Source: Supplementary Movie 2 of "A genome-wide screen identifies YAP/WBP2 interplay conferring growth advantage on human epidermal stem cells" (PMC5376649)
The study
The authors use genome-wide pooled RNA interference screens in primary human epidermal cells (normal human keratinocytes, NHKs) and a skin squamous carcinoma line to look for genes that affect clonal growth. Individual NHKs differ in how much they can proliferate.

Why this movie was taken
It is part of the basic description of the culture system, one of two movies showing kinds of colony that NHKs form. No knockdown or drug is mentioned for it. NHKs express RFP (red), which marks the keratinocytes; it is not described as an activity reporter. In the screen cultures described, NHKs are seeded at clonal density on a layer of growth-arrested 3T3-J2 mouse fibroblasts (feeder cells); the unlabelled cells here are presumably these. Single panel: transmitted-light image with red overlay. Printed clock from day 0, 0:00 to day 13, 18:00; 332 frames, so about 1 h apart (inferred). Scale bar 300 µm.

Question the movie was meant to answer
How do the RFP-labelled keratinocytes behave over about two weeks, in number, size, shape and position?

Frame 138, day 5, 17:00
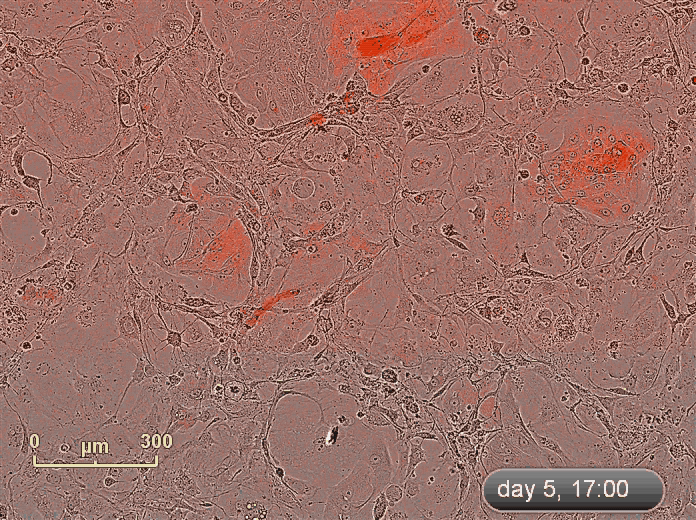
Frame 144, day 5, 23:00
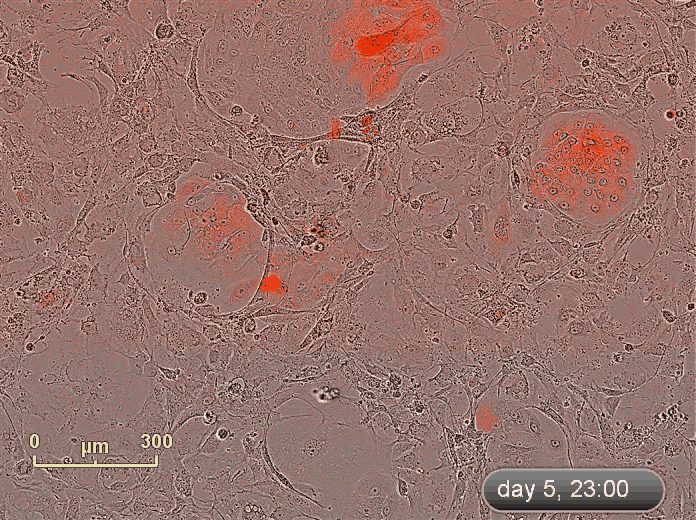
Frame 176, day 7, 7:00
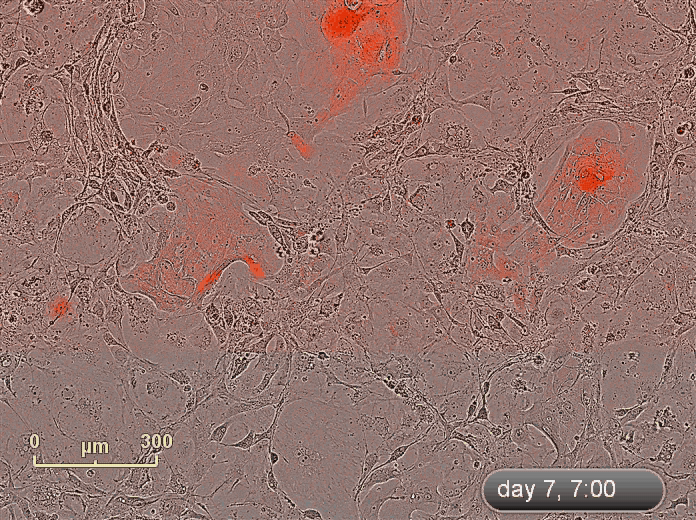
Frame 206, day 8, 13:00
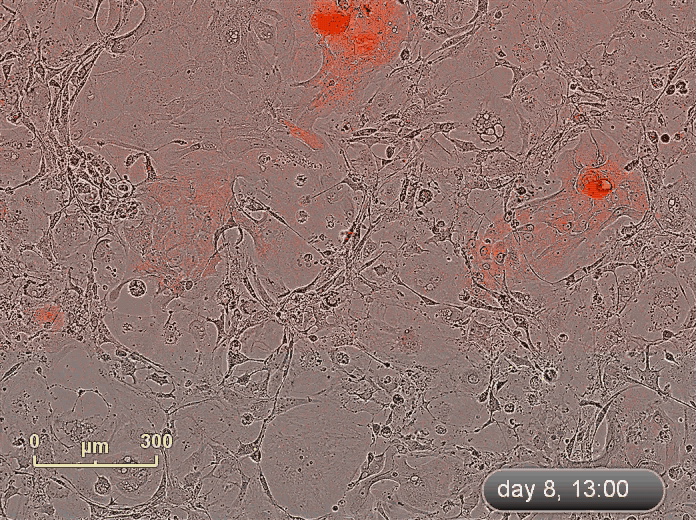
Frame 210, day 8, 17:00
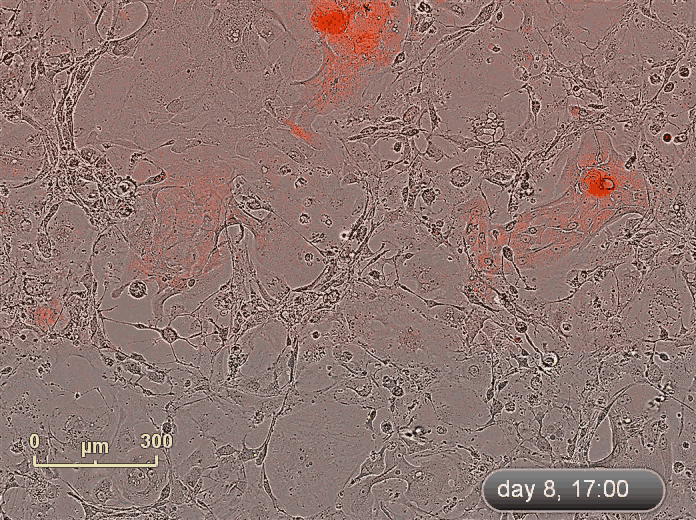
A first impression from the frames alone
A large epithelial-looking sheet has little or no visible RFP. Seen: a broad sheet of closely spaced nuclei with prominent nucleoli meets the RFP-positive strip, pushes a feeder bundle outward and persists for days with weak or absent signal. Established: growth-arrested feeders should not make such a sheet. Inference: these may be keratinocytes with silenced, diluted or absent reporter, so labelled area could seriously underestimate keratinocyte growth and affect how this colony type is classified. Arrest-escaping feeders remain possible.

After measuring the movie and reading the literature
A growing skin-cell colony almost lacks red label
In a movie whose skin cells are said to be red, one large patch of skin-like cells shows almost no red for days, possibly because its founder cell never received the label, so red area alone would undercount the skin cells.

Two tests that would settle this cannot be run: species or keratin staining of the sheet, and a check for the RFP transgene. What follows is one sheet in one movie, 1 of 4 keratinocyte-like colonies in the field.

The observation holds as worded, 'weak or absent'. A compact patch of small nucleolated cells appears at the top edge around day 4, pushes feeders aside, spreads from about 0.03 to 0.20 mm2 within the field by frame 176 (partly entry from outside), meets the red colony around day 5, and later consists of large flat cells.

After background correction, the sheet reads +1.7 grey levels over frames 140-210 and stays within the feeder control's upper limit in 27 of 35 frames, while the dim labelled colony reads +18 and is brighter than the sheet in 34 of 34 usable frames. But the sheet is not zero. It exceeds the control limit in 20 of 22 frames at 211-260 (+2.5). A second feeder control reads +1.6 then, so correction error explains part; weak expression, autofluorescence or scattered light could supply the rest.

The cells are probably keratinocytes: they resemble the labelled Movie 1 colony in form and in how they push feeders, and their later enlargement matches the caption's description of abortive colonies. Escaped feeders remain possible.

The cause is untested. I favour a founder that never carried RFP: the patch is near background when it is a small cluster, and feeders separate it from the red colony until they meet. The paper's screen virus carries RFP and was used at MOI 0.5, and an independent study in the same feeder system found 23% labelled keratinocytes at MOI 1, stably expressed. The paper does not say how the filmed cells were labelled, so this is inference. Very low expression, silencing or dilution is not excluded; a red cell seen at the same edge at frames 66-68 could not be linked to the sheet.

For the reader's practical point: at frames 176-180 the sheet covers about 32,000 pixels against roughly 41,000 red-positive pixels field-wide, so red area alone would miss around 40% of likely keratinocyte area in this one field. The paper's screen counted barcodes and its clonal assays used dye, so its measurements do not rest on RFP area. The sheet is not mentioned in the paper. It is best read as an ordinary consequence of incomplete labelling.

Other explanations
1. Transduced clone with very low or silenced RFP: about 20%. For: small positive residual; patchy red in the Movie 1 colony; a red cell at the same edge at f66-68 (+56 at f68). Against: that cell is gone by f70-71, so it probably left the field and is not shown to be the founder; patch is near background already as a small cluster.
2. RFP diluted by division or thinned by flattening: about 8%. For: growing Movie 1 colony is dimmer than isolated cells; the sheet's residual rises slightly from 140-210 to 211-260. Against: near background both compact and spread; the adjacent flat colony stays about +17 to +18 to f260, though it too falls to +7 by f267-330.
3. Feeders that escaped arrest: about 8%. Against: epithelial form unlike surrounding feeders. Not excluded without a species marker.
4. Display or illumination artefact producing the apparent absence: about 4%. Gradient and horizontal seam are real, but labelled cells at the same rows are detected.

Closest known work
PMC3854753 (opened) is nearest: human keratinocytes on mitomycin-treated 3T3-J2 with EGFP lentivirus; under 10% positive at MOI 1 without polybrene, 23.4% with it; transduced growing colonies positive in almost all cells and stable for at least 18 days; marker pattern same as untransduced colonies. Same: labelled and unlabelled keratinocytes together. Left as new: only a two-week live record of a nearly unlabelled sheet meeting a labelled colony.
PMC6904747 (opened): finds keratinocyte colonies on feeders from transmitted light by nucleoli and borders; supports identity call, does not address reporter loss.
PMC5376649 (source, opened).
PMC10935907, PMC8097075: listings only, not opened.

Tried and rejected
Tracing the founder failed (field edge). Claim of signal indistinguishable from feeders throughout was narrowed after a check. The earlier argument that signal 'does not return once growth slows' was dropped: the residual does rise slightly. Nuclear counting not attempted: compression makes calls unreliable. Whole-field red-positive area includes noise and non-colony spots, so area comparison is rough. Growth by division not separated from entry into the field.

